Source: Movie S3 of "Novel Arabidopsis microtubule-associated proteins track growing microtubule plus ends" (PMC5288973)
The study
The authors examine two related Arabidopsis proteins, GPT1 and GPT2, homologues with no domains of known function, one of which had been isolated earlier as a putative microtubule-associated protein. They tag them with fluorescent proteins and film them in living plant cells.

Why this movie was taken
To compare GPT1 with EB1, an already known marker of growing microtubule plus ends. Interphase root epidermal cells of Arabidopsis seedlings stably co-express GFP-GPT1 (green, constitutive 35S promoter) and EB1b-mCherry (magenta, from a genomic EB1b construct); overlap of the two colours looks white. Single merged panel, spinning disk confocal, 60x objective. In each acquisition mCherry was recorded first (0.2 s), then GFP (0.5 s), so the two colours are slightly offset in time. The methods give 2 s between images for interphase cells; no clock is printed. 106 frames. Scale bar 5 µm.

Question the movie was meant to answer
Where is the GPT1 signal in the cell relative to the EB1 signal, and how do the two behave over time?

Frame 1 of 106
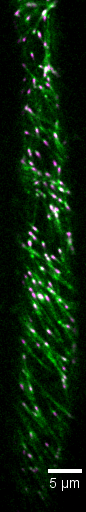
This root epidermal cell, in interphase, holds its microtubules in a thin cortical layer under the plasma membrane, where in plant cells they guide cellulose synthase and so bias the direction of cell expansion. Each microtubule switches between growth and shrinkage, mostly at its plus end. EB1 recognises the freshly added tubulin there, in a nucleotide state that soon matures, so known EB1 comets mark growing ends and vanish when growth stops. The experiment asks whether GPT1, which has no domain of known function, shares that site or binds elsewhere on the polymer.

The array is already busy: dozens of short EB1b comets are scattered along the cell, so many ends are probably growing at once. GPT1 labels long, mostly oblique filaments, presumably the cortical microtubules, and is also concentrated at many comets, where the two signals coincide. The match is uneven, since some comets are dominated by EB1b and others have GPT1 extending beyond them. The brief delay between channels should shift a growing tip by only tens of nanometres, too little to explain the larger offsets. GPT1 therefore seems to occupy both lattice and tips, although 35S-driven expression could exaggerate its lattice binding. Growth direction, and thus whether GPT1 leads or trails EB1b, needs later frames.

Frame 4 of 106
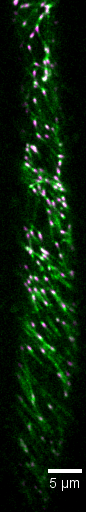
The cortical microtubules are elongating at many ends, and GPT1 travels with the growing plus ends. Several EB1b comets near the middle of the cell advance along filament paths by roughly 1 µm over the nominal 6 s, about 10 µm per minute. Most comets followed here grow toward one end of the cell, but a neighbour grows the opposite way, so the array has mixed polarity.

That motion answers the question left open: on several comets in both directions, a small GPT1 cap lies ahead of the EB1b peak, with a fainter GPT1-labelled lattice behind. Fixed channel misalignment could not reverse with growth direction. The later GFP exposure would, but at this speed should add only about 0.1 µm, less than the clearest offsets. GPT1 probably binds nearer the extreme tip than EB1b, which is known from in vitro work to peak slightly behind it. The cap's strength varies between frames and ends, so its occupancy remains uncertain.

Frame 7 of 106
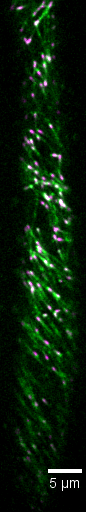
Cortical microtubules keep growing, but one end in the middle of the cell appears to pause, separating the two proteins' behaviour. Its EB1b comet advances, then fades and becomes dominated by GPT1; over the last step the faint remaining tip hardly moves. EB1b probably disappears as the tubulin state it recognises matures without replacement, while GPT1 remains briefly, suggesting different binding requirements. GPT1 still marks the filament behind, which argues against the whole microtubule leaving focus, but a tilted tip is possible. No shrinkage is visible, so this is not yet evidence of catastrophe.

A nearby comet carries its GPT1 cap in front for most of the interval, then largely loses it while EB1b stays bright, so cap strength is variable even on a growing end. Elsewhere, several comets follow one another along closely spaced paths, and two pass side by side in opposite directions. The crowded, intensely GPT1-labelled tracks are therefore probably overlapping or bundled microtubules, some antiparallel.

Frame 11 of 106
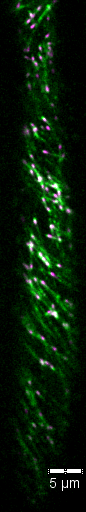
Microtubules growing at steep angles meet and cross in the cortical layer, and their tips appear to carry on. In the middle of the cell, three EB1b comets draw together, then part along three paths, each covering about 1.5 µm in a nominal 8 s. As two separate, GPT1 extends ahead of EB1b on both, strengthening the case against a fixed channel offset. These crossings show no clear stall or bundling, though microtubules at slightly different depths could pass without contact.

Nearer one end of the cell, another comet grows sideways from a lengthwise filament, drawing a GPT1-labelled lattice behind it. It may have been nucleated as a branch on that filament, as happens in plant cortical arrays, but its birth was not seen.

A GPT1-dominated end, probably the one that paused, disappears within a frame and the filament behind it fades, fitting shrinkage or loss of focus. GPT1 therefore probably outlasts EB1b only briefly there.

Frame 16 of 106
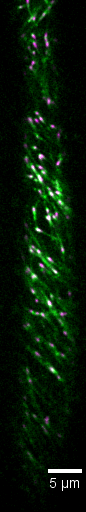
Growing ends keep arising in the middle of the cell, so the comet population is being renewed. Two faint tips become visible close together, brighten within about 2 s and then grow in the same direction at roughly 9–10 µm per minute. They may be newly nucleated, rescued or rising into focus, since no parent end was seen. On one, EB1b is obvious before a clear GPT1 cap appears ahead of it. The other carries both signals almost from the start, so GPT1 recruitment has no fixed order relative to EB1b here.

These tips run alongside an oppositely growing end, and one passes it without evident stalling, supporting mixed polarity. A nearby tip grows steadily but loses its leading GPT1 cap, while GPT1 becomes strong just behind it. Constant cap strength is therefore not needed for growth, though an overlapping microtubule could add that trailing signal. A sideways microtubule in mid-cell now appears attached to a lengthwise filament, like a branch. Its tip, however, is one of the three that met earlier and has run continuously from the cell margin for about 24 s, so it crossed that filament rather than being nucleated on it.

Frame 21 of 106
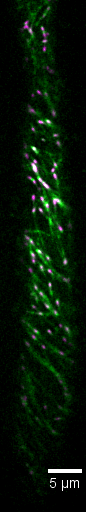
A growing microtubule in the middle of the cell appears to join a neighbouring track, giving clearer evidence that intense GPT1 tracks can be bundles. Its EB1b comet approaches at a shallow angle, roughly 30°, then turns to follow the same oblique path behind other tips, forming one elongated zone of EB1b and GPT1. Plant microtubules meeting at shallow angles are known to zipper together through crosslinkers such as MAP65. Whether GPT1 contributes is unknown; overlap alone would strengthen its signal. The tips keep advancing at about 10 µm per minute, so joining does not evidently stop growth. Crowding hides the caps inside this zone, but a neighbouring tip moving the same way still often shows GPT1 ahead of EB1b.

Near the cell margin, a sideways microtubule loses its EB1b comet while its GPT1-labelled filament remains visible, then dims. Growth probably stopped, although the tip may have curved out of focus. GPT1 lattice binding evidently does not need an EB1b comet in view.

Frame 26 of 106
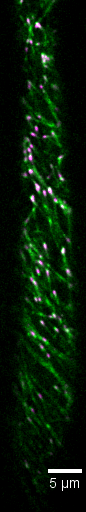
The bundled-looking group in the middle of the cell breaks up, showing that microtubules sharing a track keep independent plus ends. One tip appears to veer off sideways with its EB1b comet intact, having carried a GPT1 cap ahead of it earlier. Another loses its comet in the last 2 s while the long GPT1-labelled track behind it dims. This should not be read as shrinkage: in the same step EB1b comets across the cell brighten by about a fifth, and filaments toward both cell ends reappear, so the imaging plane probably shifted and left this track out of focus. A follower keeps growing at about 11 µm per minute and ends the interval with GPT1 again ahead of EB1b.

Beside them, three tips cross and part. One keeps growing, another weakens as it advances, and the third appears to slow as its EB1b fades. GPT1 does not clearly persist on either fading tip, so its earlier outlasting of EB1b is not a general rule. Elsewhere two oppositely growing tips converge, though the frames cannot show whether they touch.

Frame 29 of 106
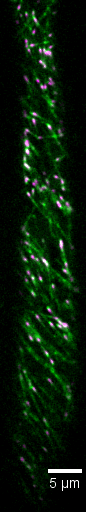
Growing microtubules meet head-on and keep elongating. Near one side of the mid-cell, two tips approach, overlap and part in opposite directions by the last frame. They are probably the converging pair noted earlier; whether they ran on one bundle or at different depths is unresolved.

Nearby, the same happens to a second pair. One tip comes along the cell while another approaches from the cell margin; they merge into one compact comet about 2 s later, lengthen, and are separate again by the last frame, each continuing the way it was already growing. The compact comet was therefore a brief crossing of two ends, with no sign that contact stopped either. As they part, GPT1 lies on the leading side of the outgoing tips, and a neighbour growing the opposite way also has GPT1 in front, strengthening the case for a leading position set by each tip. The caps again vary: another end loses its cap, then its EB1b weakens, while it seems to keep moving.

A strongly GPT1-labelled filament running between these tips dims over the interval, fitting shrinkage or loss of focus, with no retreating end clear enough to decide.

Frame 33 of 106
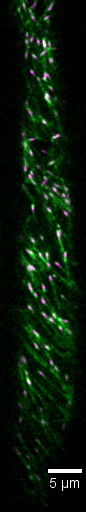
Two neighbouring microtubule ends start or resume growth in the middle of the cell, and in both GPT1 is prominent before the EB1b comet is fully formed. One begins as a GPT1-rich spot with faint EB1b and speeds up from roughly 5 to 11 µm per minute as EB1b builds behind the GPT1 cap. The other comes into view mainly as GPT1, then grows roughly the opposite way at about 11–12 µm per minute, also with GPT1 in front. GPT1 can therefore sit at an end before much EB1b is there, supporting the earlier view that recruitment order varies. Nucleation, rescue or rising into focus could each explain their appearance.

Close by, a tip growing steadily at about 10 µm per minute loses most of its EB1b in the last 2 s and hardly advances. It has no bright GPT1 cap beforehand, and GPT1 does not accumulate afterward. Growth probably paused there; no shrinkage is evident. Another tip fades while still moving, perhaps curving out of focus.

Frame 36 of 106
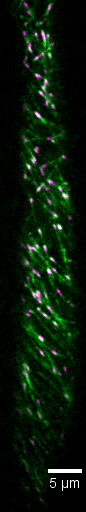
Two growing plus ends converge on one site in the middle of the cell. Their separate EB1b comets become a single compact, intensely double-labelled comet that continues in their shared general direction. The microtubules may be zippering or merely overlapping at a crossing; summed signal from two tips could explain the brightness without extra recruitment. A third tip growing the other way passes beside them at roughly 12 µm per minute without evident stalling.

Behind that tip, another grows away in the opposite direction, so the GPT1-labelled track between them is probably an antiparallel overlap. That segment brightens briefly, then dims, while both tips keep growing.

A neighbouring comet, first dominated by EB1b, gains a clear GPT1 cap in front while advancing at about 11 µm per minute. Another tip loses most of its leading cap in the last 2 s yet keeps moving. The cap can therefore both build up and weaken on a growing end, which supports changing amounts of GPT1 there rather than its complete arrival or departure, although small focus changes could contribute.

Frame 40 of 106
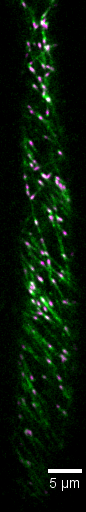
The compact double-labelled comet in the middle of the cell separates into two EB1b comets that diverge over the last 4 s, so its microtubules crossed or briefly shared a track and did not stay zippered. Both tips keep growing at roughly 12 µm per minute or faster, with little GPT1 in front, so strong caps are again unnecessary for growth.

Nearby, an EB1b-dominated tip grows for about 4 s without a clear GPT1 cap, then gains one on its leading side with no obvious change in speed. A tip growing the opposite way gains a strong cap, largely loses it and partly regains it while advancing steadily.

A third tip, with GPT1 in front, nearly stops after about 4 s as an oncoming end nears. Its EB1b fades first, leaving a weaker GPT1-rich spot for at least 2 s. This probable pause supports GPT1 sometimes outlasting EB1b; contact may have caused it, but the frames cannot show that.

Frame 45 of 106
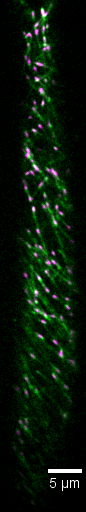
One growing microtubule in the middle of the cell carries an unusually large EB1b comet at roughly 11–12 µm per minute. Its GPT1 cap becomes clear after about 6 s, then disappears; in the last 2 s the comet becomes much smaller and its advance shortens. Growth may be faltering, though several closely packed tips could also have made the comet look large. An oncoming tip is still more than 1 µm away, so visible contact is not the cause.

A second EB1b comet follows along the same GPT1-labelled track at about 10 µm per minute. It gains strong GPT1 just ahead only at the end, probably a cap, though the leading microtubule's lattice may contribute.

The oncoming tip briefly shows GPT1 in front, again reversing with growth direction. Another tip loses its leading cap yet keeps moving at about 10 µm per minute. A neighbour growing the opposite way has its strongest GPT1 behind EB1b, so the leading position is common but not universal; underlying microtubules could add that trailing signal.

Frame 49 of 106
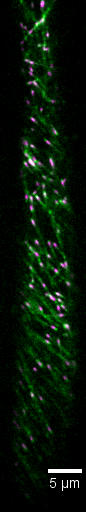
Two microtubules growing toward each other on apparently the same track meet in the middle of the cell and pass without lasting arrest. The tip that had carried the large comet and its oncoming neighbour merge into one intense, double-labelled zone, then separate, each averaging about 10–11 µm per minute. The earlier suspicion of faltering growth now looks wrong for that tip. The transient brightness is probably the sum of two ends. As they part, GPT1 lies at both outer edges of the zone, as expected if each tip carries its own leading cap, and the segment left between them fits an antiparallel overlap.

The following tip keeps growing at about 10 µm per minute while its cap weakens, recovers and weakens again.

A nearby end growing the opposite way becomes GPT1-rich as its EB1b drops, barely advances for about 2 s, then regains EB1b and speeds up. It probably paused and resumed without visible shrinkage, with GPT1 bridging the gap, although overlapping tips could complicate this sequence.

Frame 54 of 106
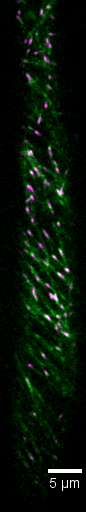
Oppositely growing microtubules repeatedly pass one another in the middle of the cell, with little sign that encounters block growth. Near one side, a compact V-shaped comet resolves into two tips that part steadily, each at roughly 11–12 µm per minute, leaving a thin GPT1-labelled segment between them. One then closes on an oncoming tip that has gained a strong GPT1 cap in front over the preceding 2–4 s. Their comets merge by the last frame, with GPT1 brightest at the edges each tip would lead with, but the outcome of this meeting is not yet visible.

Across the cell, another pair separates along a GPT1-rich track. One member then meets an oncoming tip, and both appear to emerge after about 2 s. The track between the parting tips dims again. It was probably an antiparallel overlap, but two stacked lattices could explain its strength without any GPT1 preference for overlaps. Nearby, a tip without a clear cap keeps advancing at about 10 µm per minute while its EB1b weakens.

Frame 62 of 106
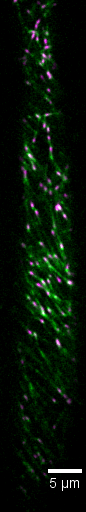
The meeting in the middle of the cell resolves: the merged comets separate and tips appear to continue in both directions. Just beside them, two oppositely growing tips also pass, averaging roughly 9 and 11 µm per minute over the next 10 s. The slower one crosses another oncoming group by the second-last frame without lasting arrest. As they part, GPT1 leads EB1b on tips heading both ways, although one cap is largely gone 2 s later.

Nearby, an EB1b-dominated tip grows at about 12 µm per minute for 10 s without a clear cap. It outpaces a capped neighbour, so a strong GPT1 cap is not what sets growth speed.

Another tip advances quickly, then stops in the last 2 s. Its EB1b drops sharply while a GPT1-rich spot stays in place. This is probably another pause in which GPT1 outlasts EB1b, fitting different binding requirements; no shrinkage is visible yet.

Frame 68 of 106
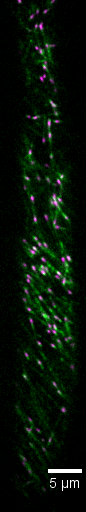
A microtubule end in the middle of the cell starts or resumes growth with GPT1 present before a strong EB1b comet. A GPT1-rich spot on a track creeps forward over the first 4 s or so, with GPT1 in front as faint EB1b appears. EB1b then becomes dominant, and in the last 4 s the tip averages about 10–11 µm per minute. This repeats the earlier GPT1-first sequence; nucleation, rescue or movement into focus could explain it.

Next to it, opposing tips converge and form an intense, double-labelled cluster, which is becoming several foci by the last frame. Whether all continue is unresolved. At the cell margin a similar meeting does resolve: one tip continues lengthwise while at least two leave sideways, so brief crowding again does not evidently block growth.

Another tip there keeps GPT1 ahead of EB1b for several frames, then largely loses that cap while still advancing. A fast, EB1b-dominated neighbour averages about 12 µm per minute with little GPT1, again separating cap strength from growth speed.

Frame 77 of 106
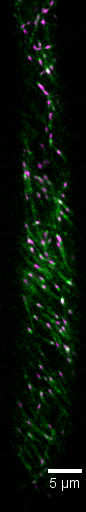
Growing microtubules keep sharing tracks and passing one another. In the middle of the cell, the double-labelled cluster resolves into several separate EB1b comets within about 6 s, so that crowding did not visibly arrest the group. Beside it, two plus ends follow each other along one GPT1-rich track, about 1 µm apart, both growing at 10–11 µm per minute for about 12 s. That requires at least two microtubules on the track, probably bundled in parallel, and both brief caps and the leader's lattice could contribute GPT1 between the tips.

Another pair meets, merges into one bright zone and probably passes. One tip emerges with GPT1 on its leading side; the other keeps about 11 µm per minute without a clear cap. Nearby, a steadily growing tip shows a cap, loses most of it, regains it and loses it again within about 8 s.

Nearer one end of the cell, a sideways microtubule loses its EB1b comet and GPT1 signal together, fitting either growth arrest and shrinkage or curving out of focus.

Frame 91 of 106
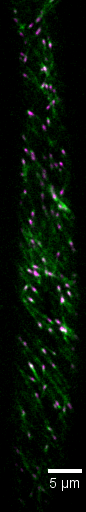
A shared microtubule track near one end of the cell splays apart, so it held several microtubules that stayed separable. EB1b comets queue along one GPT1-labelled path, then two or three fan out toward the cell side, drawing diverging filaments that still converge behind them. These tips leave at roughly 8–11 µm per minute, fitting a loose parallel bundle.

In the middle of the cell, one plus end keeps a GPT1 cap ahead of EB1b for at least 10 s at about 13 µm per minute, then loses it while still advancing. Caps can therefore last, and fast growth is not limited to uncapped tips.

At the mid-cell margin, several tips converge into an intense double-labelled cluster, which within about 10 s gives way to an oblique, GPT1-rich track with few comets. Overlapping or bundled lattices probably remain after the growing ends pass on or stop. This again separates GPT1 lattice binding from EB1b, but cannot show that GPT1 prefers or makes bundles.

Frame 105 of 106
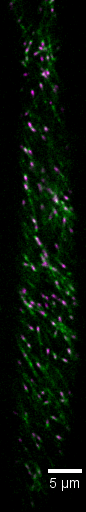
The cortical array keeps renewing itself to the end, and a nearly bare patch in the middle of the cell is crossed by growing microtubules from both sides. Two plus ends advance side by side, about 1 µm apart, at roughly 10 µm per minute. At mid-patch two tips growing the opposite way reach them, so all four briefly form a row, and then they pass; a further tip follows in the first direction. None visibly stalls, so even here the microtubules have mixed polarity. Their GPT1 caps are somewhat weaker relative to EB1b than elsewhere, and they leave about a third less GPT1-labelled lattice. Single microtubules may bind little GPT1, with brighter tracks containing several. These tips may also lie slightly out of focus, and GFP fluorescence has fallen to about half its starting level across the cell, so weak lattice labelling now cannot be compared directly with early frames.

Beside the patch, opposing tips form an intense double-labelled streak. One end then leaves with GPT1 ahead of EB1b, while an EB1b-rich group moves away the opposite way and the GPT1 streak between them fades. This again fits transient overlap rather than blocked growth.

Overall, GPT1 accompanies EB1b at nearly all growing ends and is often ahead of it by a varying amount, and it also binds the lattice.

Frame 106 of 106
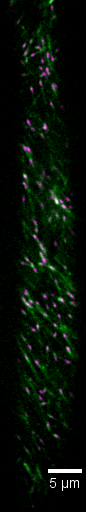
In this last 2 s step the microtubules near mid-cell keep growing both ways while the amount of GPT1 at their tips changes. Three or four ends heading obliquely the same way advance about 0.3–0.4 µm, or 9–12 µm per minute. Their leading GPT1 caps weaken while EB1b comets persist. Over the whole cell about a third of followed tips lose more than 40% of their forward GPT1 in this step, somewhat more than the usual fifth, and total GFP signal does not drop. An opposing tip ends with strong GPT1 just ahead of a bright EB1b comet. That GPT1 lies where a small, weak comet sat before, so it could be a new cap or GPT1 left on another end as its EB1b faded.

The amount of GPT1 at a tip thus fluctuates within seconds without a matching change in growth, perhaps because it exchanges quickly, so a strong cap is not needed from moment to moment. This does not mean that growing ends do without GPT1, since some signal stays at nearly every EB1b comet. The movie places GPT1 at and often ahead of EB1b, and along the lattice, but does not show what GPT1 does there, and constitutive overexpression may inflate the lattice signal.

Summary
Cortical microtubules in this interphase root cell kept remodelling through growth at individual ends for a nominal 210 s. EB1b, known to bind recently added tubulin, formed comets on growing plus ends, more than 100 per frame throughout. Followed tips grew at a median of 10 µm per minute (middle half 9–11, if frames are 2 s apart), about 63% toward one end of the cell and 37% toward the other. GPT1 labelled microtubule lattices throughout and accompanied nearly every EB1b comet, its peak commonly ahead of EB1b but varying in strength and position.

Some ends appeared to pause (about 12, 78 and 122 s), occasionally keeping a GPT1-rich spot as EB1b faded. Others started or resumed growth with GPT1 prominent first (64 and 134 s), although EB1b came first on one tip near 30 s. Opposing tips repeatedly met and passed (54, 56, 96, 122 and 204 s). Tracks gained tips at about 40 s and splayed by 180 s, so many probably held several microtubules with independent ends. Comets remained plentiful to the end, so growth was continually renewed; shrinkage was never clearly resolved. Focus drifted until about 48 s and then recovered abruptly, and GFP faded by about half, so slow dimming of GPT1 tracks is not evidence of GPT1 loss.

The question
GPT1 lies on the microtubule lattice and at nearly all EB1b-marked growing plus ends, and the two travel together. On average GPT1 peaks about 0.2 µm ahead of EB1b on tips heading both ways, which rules out fixed misregistration; the channel delay should add only about 0.06 µm. In individual frames GPT1 is ahead in about half, coincident in about a third and behind in fewer than a fifth, where crossing lattices may contribute.

The movie answers clearly for shared plus-end localisation, co-movement and average order along the tip. The offset is near the resolution limit, so a missing forward cap in one frame does not mean that GPT1 is missing. In HeLa cells another tip protein, ch-TOG, likewise sits about 0.1 µm ahead of EB1 (PMC3520847). Overexpression could inflate lattice signal, and function is untested.

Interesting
1. The amount of GPT1 at a tip rises and falls over about 2–4 s during steady growth (frames 40, 77 and 106), and mean cap strength does not predict growth speed across about 550 followed tips. GPT1 may exchange rapidly and may not set growth rate. Confidence is moderate, as focus and crossing filaments contribute. Test with TIRF on purified proteins, and measure growth in *gpt1 gpt2* mutants.

2. GPT1 can precede EB1b at starting or resuming ends (frames 33 and 68) and outlast it at pauses (frames 7, 40 and 62), though on average both fall together when a comet disappears. It may recognise a tip structure that does not depend on EB1. In the same study's movie of the *eb1* triple mutant, GPT1 foci still move steadily along filaments, with a sharp front and a labelled tail, so EB1 is not strictly required for GPT1 to mark moving ends. Confidence is moderate for EB1 independence and low for the order of events, because stacked tips could mimic it. Test with slowly hydrolysable GTP analogues on purified proteins.

3. GPT1 is intense on probable bundles and antiparallel overlaps, but somewhat weaker behind tips crossing the bare patch (frames 49, 91 and 105). It may prefer bundles, or signals may simply add. Confidence is low, and GFP fading weakens comparison of early with late frames. Compare GPT1 with tagged tubulin per microtubule under native-promoter expression, alongside MAP65.

